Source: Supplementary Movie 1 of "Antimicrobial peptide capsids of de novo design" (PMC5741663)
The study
The authors design short peptides that assemble into hollow, virus-like shells about 20 nm wide (C3-capsids), and test how they act on bacteria and on model membranes. There are no cells here: the sample is a flat synthetic phospholipid bilayer supported on mica, made from anionic vesicles that mimic bacterial membranes (PC/PG lipids, 3:1; the text does not say whether DLPC/DLPG or POPC/POPG was used for this movie).

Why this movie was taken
To watch the bilayer in real time before and after capsids are added (about 3 µM total peptide). It is in-water tapping-mode atomic force microscopy, label-free. Colour shows surface height (by the usual convention, lighter is higher; no colour bar is visible). Each scan covers about 2 µm and takes 13 s, in alternating directions; the red line appears to mark the current scan line, and black in the first frame appears to be area not yet scanned. The clock (min:s) is approximate time from capsid injection, at the middle line of each scan, from -01:16 to 04:57. The probe was raised during injection. Scale bar 200 nm.

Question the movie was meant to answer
Does the bilayer surface change after capsids are injected, and if so how, where and how soon?

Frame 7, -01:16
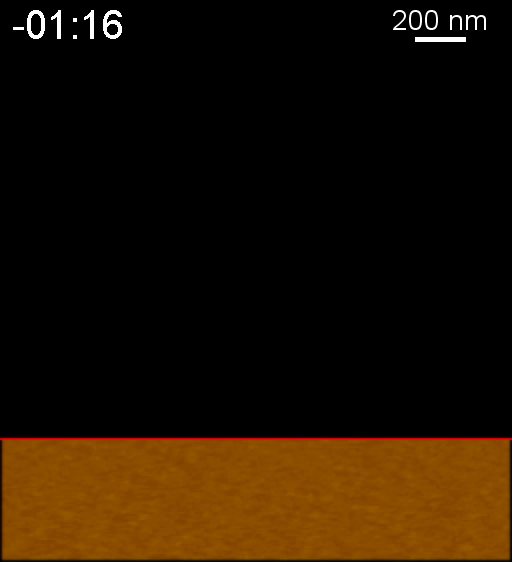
The system is a single fluid phospholipid bilayer, resting on mica with a thin water film normally in between. Its two leaflets mix zwitterionic PC with anionic PG, so the exposed face carries the negative charge that makes bacterial membranes attractive to cationic antimicrobial peptides. In such bilayers lipids diffuse sideways within each leaflet and the hydrophobic core, a few nanometres thick, keeps ions and water out; small gaps tend to reseal because exposed acyl chains are costly. The experiment will add peptide shells about 20 nm wide and ask whether they sit on this surface, spread into it, or remove or thin lipid. Height should separate these outcomes: bound capsids would stand above the membrane, while pores or thinned patches would lie below it.

More than a minute before injection, the membrane appears intact and at rest. The strip scanned so far, roughly a quarter of the field, is nearly uniform in height, with no pits, raised particles or domain boundaries, as expected for a well-mixed fluid bilayer. The faint, fine texture is probably scan noise rather than lipid structure. With no defect exposing the mica, flatness alone cannot prove full bilayer coverage, and the remaining area is still unscanned.

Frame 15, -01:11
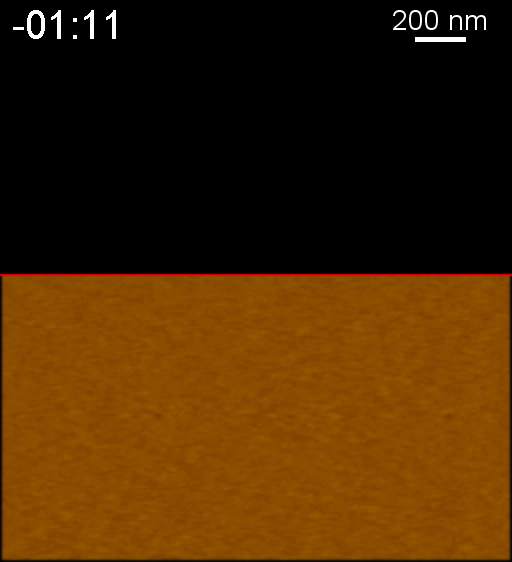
The bilayer is still at rest, and the newly scanned membrane, now bringing coverage to a little over half the field, is as level as the first strip. This extends the baseline rather than recording a change, because each patch has been probed only once, so it cannot yet show whether the surface is stable over time. Sideways lipid diffusion continues unseen, since exchanging PC and PG within a well-mixed leaflet leaves its height unchanged.

Two faint, tiny low spots lie on nearly the same scan lines. They are barely deeper than the background texture, so they are probably a momentary tip fluctuation, although small shallow packing defects are possible. Neither resembles an open hole down to the mica, and a second pass would tell: a real defect should recur in place unless it reseals or drifts. With no capsids added yet, peptide cannot be the cause.

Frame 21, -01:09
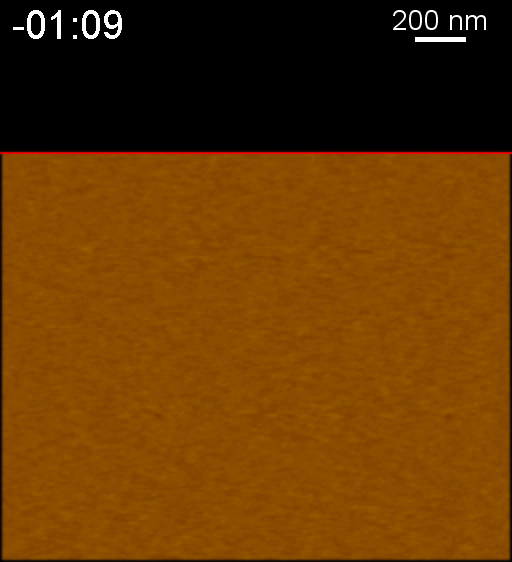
The membrane shows no visible change and is still at rest before injection. The newly probed strip, which brings coverage to about four-fifths of the field, is as level as the rest, with no open holes, raised particles or step between thicker and thinner lipid. A faint low streak lies along the scan direction and is no deeper than the background texture, so it is probably noise rather than a gap between lipids.

This uniformity fits PC and PG staying mixed in one fluid phase. In other solid-supported fluid bilayers, lipids typically diffuse at one to a few square micrometres per second (PMC4704007), so a molecule could wander across a field this size within one 13 s scan, which works against lasting patchiness. Height alone cannot show that motion here.

The two earlier low spots look the same only because the tip has not returned to them, so their persistence says nothing yet about whether they are real defects.

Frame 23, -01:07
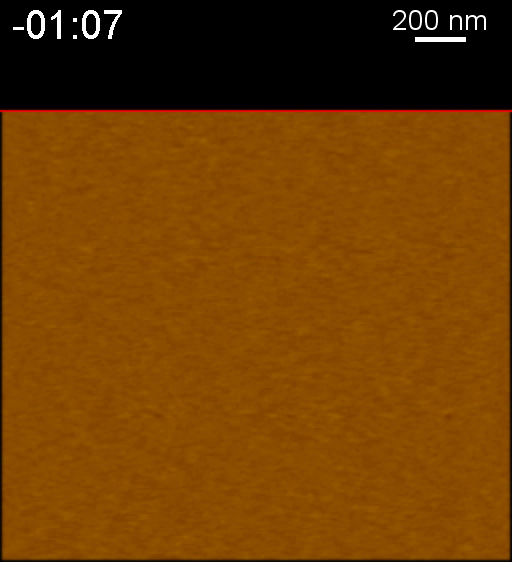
The bilayer is still at rest before injection and shows no visible change. The newly probed strip brings coverage to nearly nine-tenths of the field, and it is as level as the rest, with no pit, raised particle or step in thickness. Its faint mottling matches the background texture elsewhere, so it gives no reason to infer lipid domains or defects.

The tapping tip does not visibly tear or drag the membrane as it advances, which would probably leave gaps or ragged edges along its path. Lateral cohesion from the hydrophobic effect probably helps the fluid leaflets withstand this gentle contact. That matters for the control, because later damage will be easier to assign to peptide if scanning alone causes none. A repeat pass is still needed to show that the membrane tolerates repeated probing and to test the two faint low spots.

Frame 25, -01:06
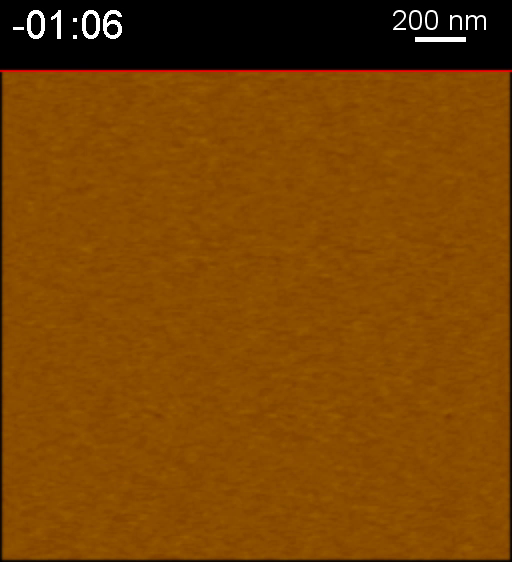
The bilayer is still at rest before injection, with no visible change. The newly probed strip brings coverage to all but a few per cent of the field and is as level as the rest, without an open hole, raised particle or step in thickness. The strips scanned earlier have not been revisited, so their unchanged look, including the two faint low spots, is not evidence of stability.

This level surface rules out only defects that are wide enough and last long enough for the tip to register. In fluid bilayers generally, thermal motion can open water-filled gaps around a nanometre wide that close in far less than a second, and such gaps would probably escape this scan. The baseline therefore shows a membrane without lasting, resolvable damage. It does not show one that is perfectly sealed at the molecular scale.

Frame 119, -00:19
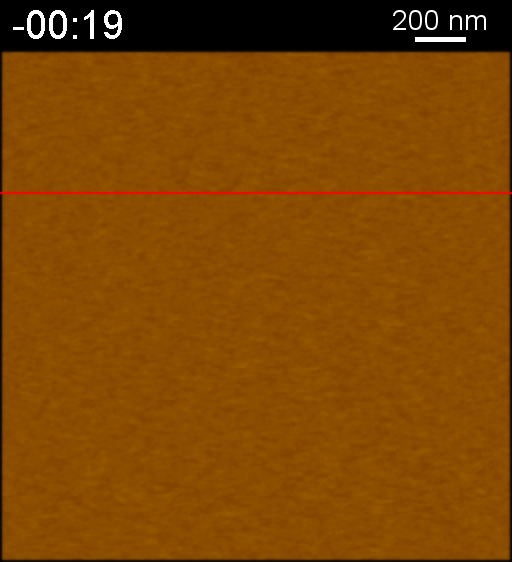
The bilayer is still at rest, and repeat passes now show that the baseline is stable. The scan has covered the whole field and retraced it several times over about 47 s, and the membrane stays level, with no lasting pit, step or patch. The two faint low spots are gone after the tip's return, so they were probably tip fluctuations, although brief packing defects that resealed or moved cannot be excluded. One pass recorded a slightly coarser texture, but the next replaced it with the usual smooth surface, so that was probably scan noise rather than lipid demixing.

One tiny feature does recur. From about -00:52, a faint raised speck roughly 40 nm wide near one edge stands at the same place in three successive passes, where it is the highest or nearly the highest point in the field, so it is probably real. It could be a particle, a small lipid aggregate, of the kind suggested on another supported bilayer before peptide was added (PMC8465339), or something under the membrane. It causes no opening so far.

The intact surface also shows that repeated tapping causes no visible, lasting damage here. Between passes, fluid lipids have probably diffused and mixed widely, leaving the mean thickness unchanged. Any persistent holes or raised particles after injection could therefore be assigned to the capsids with more confidence.

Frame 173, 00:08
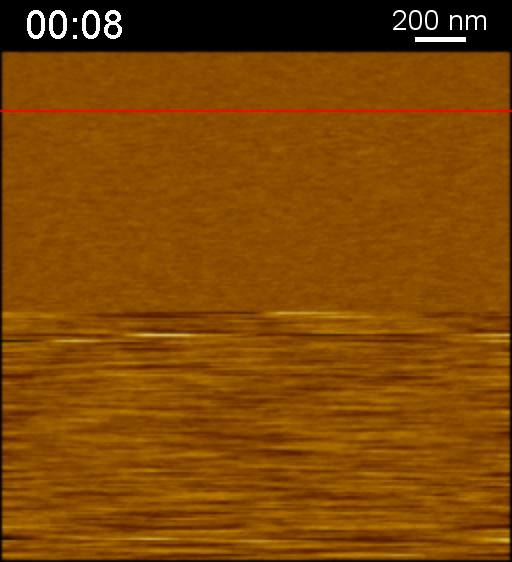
Capsids have now entered the water above the bilayer, but the membrane shows no visible response in its first seconds with them. Up to the injection it stayed as level as before. The coarse streaks over about half the field then began and ended abruptly along whole scan lines, which fits the probe being raised, so they say nothing about lipid there. Once the probe re-engaged, at roughly 3 to 4 s, the freshly scanned membrane was flat again, with no pit, thinned patch or raised shell. The strip not yet retraced still shows the pre-injection surface.

The capsids may not yet have reached this patch in number: mixing and diffusion must carry them to the surface, and 20 nm shells diffuse far more slowly than small molecules. Electrostatic attraction to PG probably acts only within nanometres in salt solution. Early binding could also be too sparse or brief to register, so this short lag does not show resistance.

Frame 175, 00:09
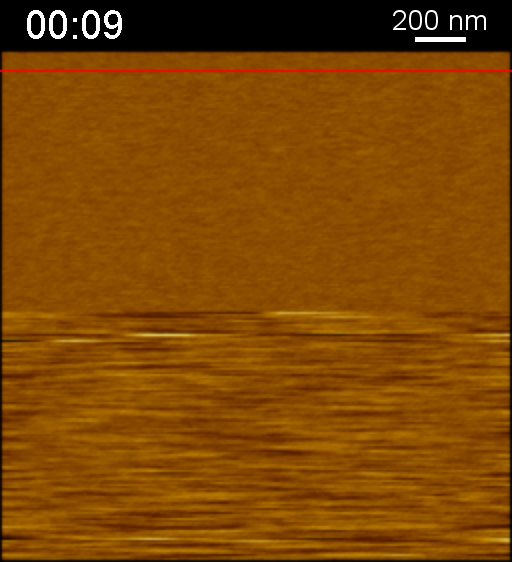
The bilayer still shows no visible response about 9 s after injection. The tip has retraced roughly another 8% of the field, and this fresh strip is level, with no hole, thinned patch or standing shell. The membrane below it has not been revisited, so its unchanged look, including one faint low speck no deeper than the texture, says nothing about stability. The streaked half dates from when the probe was raised and cannot yet be judged.

Delivery may still be limiting. A 20 nm sphere in water should diffuse at about 20 µm²/s, covering only some 20 µm in 9 s, so capsids probably depend on stirring from the injection to approach the membrane from farther away. Those that arrive must also stay bound long enough to be scanned. The flat strip therefore argues against dense, stable binding or widespread lipid loss here so far, but not against sparse contacts or peptide insertion too slight to change height.

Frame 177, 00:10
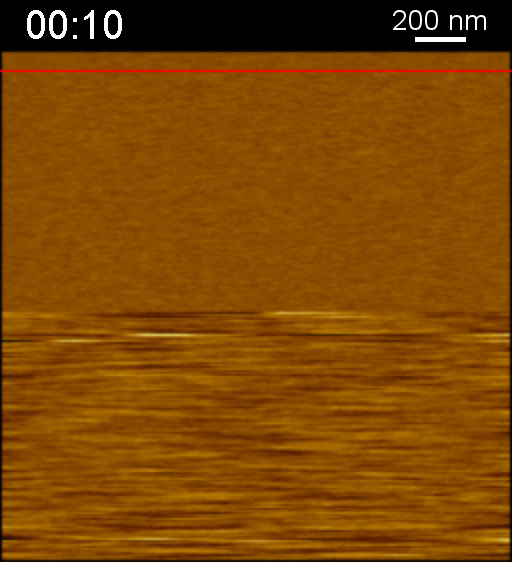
The bilayer still shows no visible response about 10 s after injection. The tip has probably turned at the field edge and doubled back, and the strip it just probed, about 4% of the field, is level, without a hole, thinned patch or standing shell. The surface just inside it was not revisited, so its sameness is no evidence of stability. The upper half has now been scanned since the probe re-engaged, while the streaked half remains untested.

This silence says something about delivery. If each shell holds a few hundred peptides, 3 µM peptide would give only about 10 nM capsids, yet a well-mixed solution at that level could still bring tens of shells to each square micrometre within several seconds. Either mixing has probably not yet brought capsids close to this patch, or the first arrivals are not sticking or are not changing its height detectably.

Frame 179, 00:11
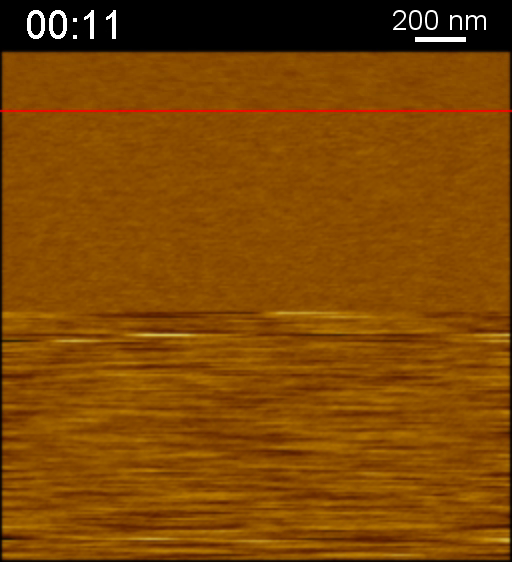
The bilayer still shows no visible response about 11 s after injection. The tip has now clearly doubled back, giving the first repeat look at the same membrane since it re-engaged. Over the 1 to 3 s between passes, the strip near the field edge stayed level, with no new hole, thinned patch or standing shell. A few faint low spots there are no deeper than the background texture, so they are not evidence of pores.

The strip just added covers roughly 0.3 µm², so if capsids were already well mixed and stuck on contact, several should probably have landed there between passes. Their absence modestly favours slow delivery or weak initial retention, though shells could also be knocked loose by the tip. Peptides could instead be lying in the outer leaflet below the level needed to open lipid, with too little height change to detect. The streaked half remains untested.

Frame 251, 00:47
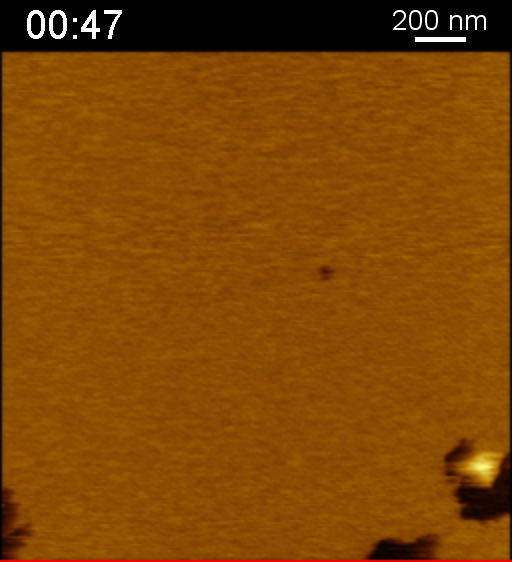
The capsids are now breaking the bilayer open from a few separate sites. The retraced membrane stays level until about 20 s. The tip then finds, in the previously streaked region, a pit roughly 90 nm wide beside a small raised body, and by about 22 s small gaps at two field edges. The pit was larger within seconds, and the raised body taller. By 47 s the pit spans over 250 nm, the edge gaps have also spread, and a separate pit about 50 nm wide has opened mid-field in membrane that was level one pass earlier.

The first pit opened within about 10 nm of the faint raised speck seen before injection, so a pre-existing irregularity probably helped attack start there. The mid-field pit had no such precursor, so one is not always needed. The raised body is wider than one 20 nm shell; it is probably clustered capsids or peptide–lipid debris gathered at the speck, broadened by the tip. Attack may have begun in this half while it was still untested, which weakens the case for slow delivery.

Peptide probably coats exposed lipid edges, lowering the line tension that would otherwise round and reseal holes; their ragged outlines fit this. Depth suggests lost lipid, perhaps down to mica. Most membrane remains level, favouring local nucleation and outward growth over uniform thinning.

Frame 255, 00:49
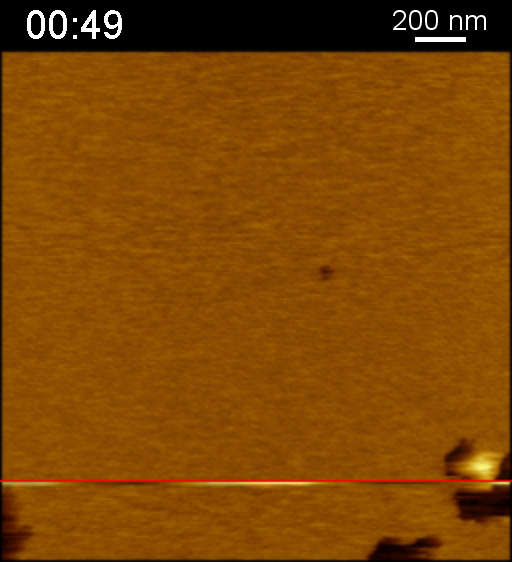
The holes persist and have changed little over this short interval. The tip has turned at the field edge and retraced about 15% of the field, so each patch there was seen again within about 4 s. The two edge gaps and the lower part of the large pit reappear in place, with nearly the same ragged outlines. Any outward shift of their borders is about 20 nm or less, close to line-to-line jitter.

A bare lipid edge in a fluid bilayer would usually smooth out or close quickly, so persistence supports the idea that peptide stabilises the rims, although adhesion to mica could also pin them. The large pit's earlier widening averaged several nanometres per second, so slow, continuing lipid removal could easily go undetected here.

The membrane between the holes is still level. The bright line along the latest scan line crosses intact membrane too, so it is probably a brief tip disturbance rather than bound capsids. The mid-field pit has not been revisited.

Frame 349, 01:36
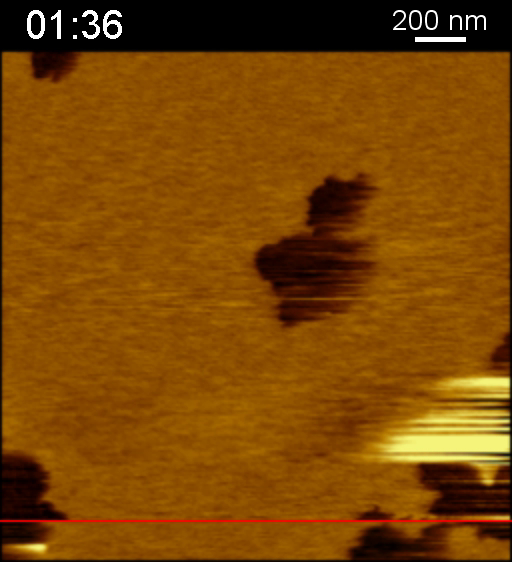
The capsids keep dissolving the bilayer from separate sites, and the holes now join up. The mid-field pit widens on successive passes from about 50 nm to 200, 320, 415 and finally near 475 nm. A second hole opens next to it by about 01:04, nearly doubles in width and meets it by about 01:20 through a neck some 100 nm wide. A new gap appears at another field edge by 01:24, and the older edge gaps spread. Roughly a tenth of the field is now open.

Peptide probably loosens lipid at the ragged rims, so the borders keep moving. That weakens my earlier alternative that mica adhesion pins them. Widening seems to slow from about 11 to 5 nm/s, perhaps as local peptide runs short, but blurred rims make this uncertain. The streakier, apparently shallower pit floor in the last pass is probably poor tip tracking rather than resealing.

The raised body now exceeds 500 nm and is streaky, so it is probably a tall, loosely attached peptide–lipid aggregate, possibly taking up removed lipid. Membrane between holes stays level, with no general thinning.

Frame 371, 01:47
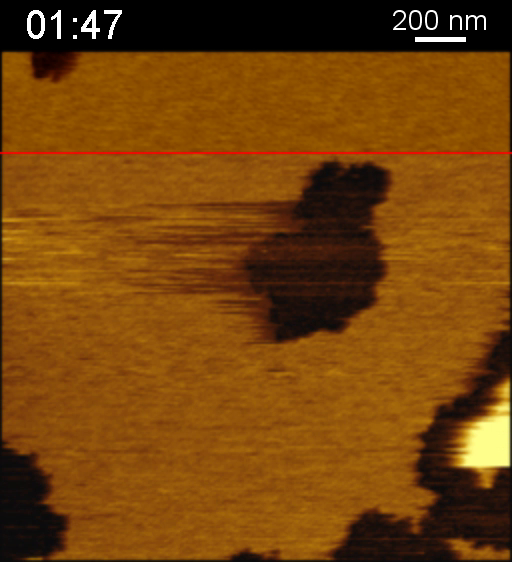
The capsids keep removing bilayer at hole rims, and the mid-field pair, already touching, opens into one broad hole. The neck joining them broadens from about 100 to nearly 300 nm, and the larger lobe reaches about 555 nm. That is near 5 nm/s across since the last pass, so widening continues without clear further slowing. Its floor now looks dark and fairly even, supporting poor tracking over resealing and fitting lipid lost through both leaflets, probably to mica.

Around the raised body, a trench about 100-150 nm wide now joins the adjoining gaps, as expected if peptide-lipid aggregates collect or release lipid nearby, although the earlier smear may have hidden part of it. The body itself is compact, about 200 nm across within the field, so the earlier width above 500 nm was probably exaggerated by poor tracking or loose material.

A new edge gap appears at about 01:37 and older ones spread, while the rescanned membrane between remains level. Streaks beside the fused hole may be a tip effect or loosened rim lipid.

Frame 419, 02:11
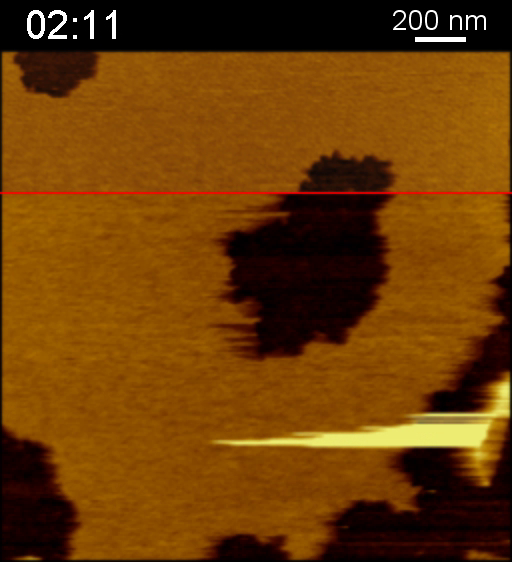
The capsids keep dissolving the bilayer mainly at existing rims, and no new hole opens in the membrane well inside the field. The fused hole's larger lobe widens from about 555 to 595 and then 635 nm, now nearer 3 than 5 nm/s, while the edge gap first seen at about 01:37 grows from about 190 to 330 nm. Other edge gaps spread, and the one beside the raised body climbs further along the field edge.

Growth is uneven: the fused hole's rim facing away from the raised body retreats about 75 nm while the opposite rim barely moves. Peptide is probably distributed unevenly along the rims, although local mica pinning is again possible.

The raised body looked compact, perhaps smaller, on one pass, then gave a micrometre-long spike lasting about a second on the next. That is probably the tip mistracking or dragging a loose peptide–lipid aggregate. All pit floors darken together in the latest pass, so height rescaling is likelier than deepening; my earlier use of floor shade as evidence for bare mica was too confident.

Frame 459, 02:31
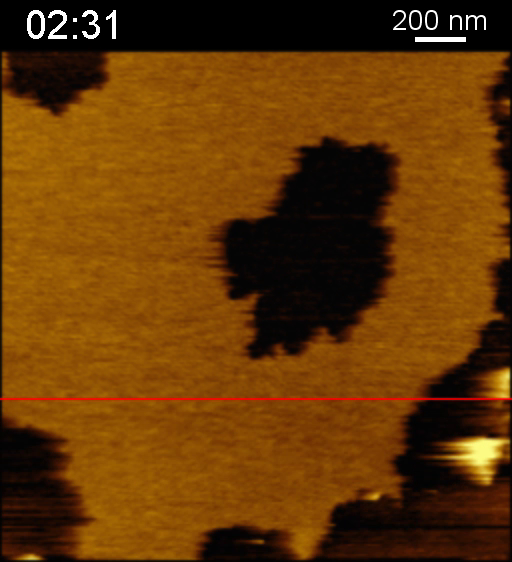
The capsids keep eroding bilayer mainly at existing rims, and no new hole opens in the membrane well inside the field. The fused hole widens from about 635 to 665 nm, near 2-3 nm/s, and its end away from the raised body advances roughly 50 nm. The rim that retreated before now stays almost still, so the active front has shifted. This argues against one permanently pinned rim and fits attack that probably varies with local peptide supply.

The large edge gap now runs nearly the whole field edge beside the raised body, narrow at its far end, probably as lipid loss advances from outside the view. The gap last measured at 330 nm reaches about 400 nm, and the membrane strip between two other gaps thins to below 100 nm.

The long spike is gone and the membrane beneath is intact, supporting tip mistracking. The raised body looks smaller and patchy in the latest pass, so the aggregate may be breaking up or being dragged. Small raised specks at rims could be peptide–lipid debris.

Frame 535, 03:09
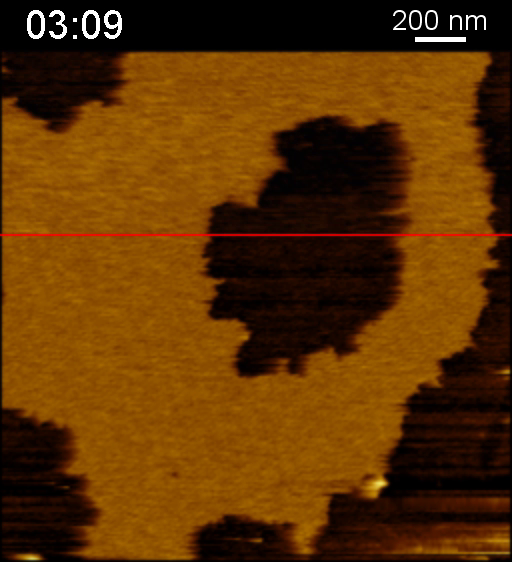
The capsids keep removing bilayer at the rims, and the fused hole now grows in every direction. Its width passes from about 665 to 770 nm, still 2-3 nm/s, and it lengthens by roughly 150 nm. The rims that had nearly stalled are moving again, so the pauses were temporary, and each rim probably alternates between stalls and advances as peptide binds and lipid leaves.

The tall body beside the large edge gap is gone by about 02:50, leaving low floor and a small raised remnant at the field edge. The aggregate probably detached, broke up or was swept away by the tip. Rims continue to retreat afterwards, so this aggregate is not needed as a local source; peptide already on the membrane or in solution probably sustains the attack.

The edge gap widens into the field, narrowing the membrane separating it from the fused hole from about 410 to 280 nm at one level. Intact membrane keeps its height. One tiny low speck there, seen on a single pass, could be a new site or noise.

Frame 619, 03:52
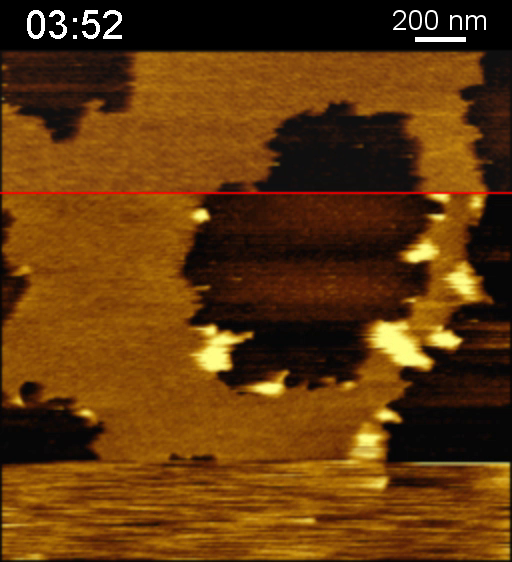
The capsids keep stripping the bilayer, and tall material now collects along the rims. One raised body at the edge gap at 03:09 becomes a pair by 03:16, then others appear on the fused hole's rim. By 03:52 there are a dozen or so, the largest over 200 nm long, while the membrane farther from the rims keeps its height. They are probably peptide–lipid aggregates, formed where capsids bind exposed lipid edges or where detached lipid gathers; height alone cannot identify them.

The fused hole widens from about 770 to 950 nm, nearer 4 than 2-3 nm/s, and the strip separating it from the edge gap roughly halves, to about 160 nm at one level. Attack from both sides and more bound peptide could explain this, though the tip may help pull loosened lipid away.

New openings also form. The tiny speck was a real site, reaching about 60 nm by 03:16, with a ragged gap at that place now about 170 nm across. Another gap enters at the opposite field edge. The streaked band is lost tip tracking, not resealing.

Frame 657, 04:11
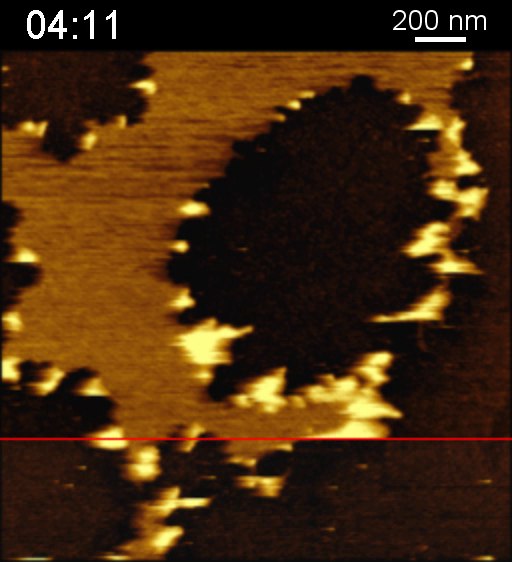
The capsids now cut the remaining bilayer into separate pieces. The strip between the fused hole and the large edge gap breaks through by about 04:03, leaving a breach over 100 nm wide, and most of what remains of it is tall material. Narrow strips probably fail first because peptide attacks both rims and little intact lipid lies between them.

Near the opposite end of the field, the 170 nm gap opens into neighbouring gaps. A membrane bridge there is still continuous at 04:08 but reduced to ragged remnants by 04:11. Losing it within seconds suggests detachment of a weakened piece rather than steady rim erosion. Some aggregates end abruptly along scan lines, so the tip probably helps sweep loosened material away.

Raised bodies now line nearly every rim, consistent with peptide–lipid aggregates forming at exposed edges. Where not breached, the fused hole spans about 1,050 nm, still widening at roughly 4–5 nm/s. Membrane away from the rims keeps its height, so removal still proceeds from edges.

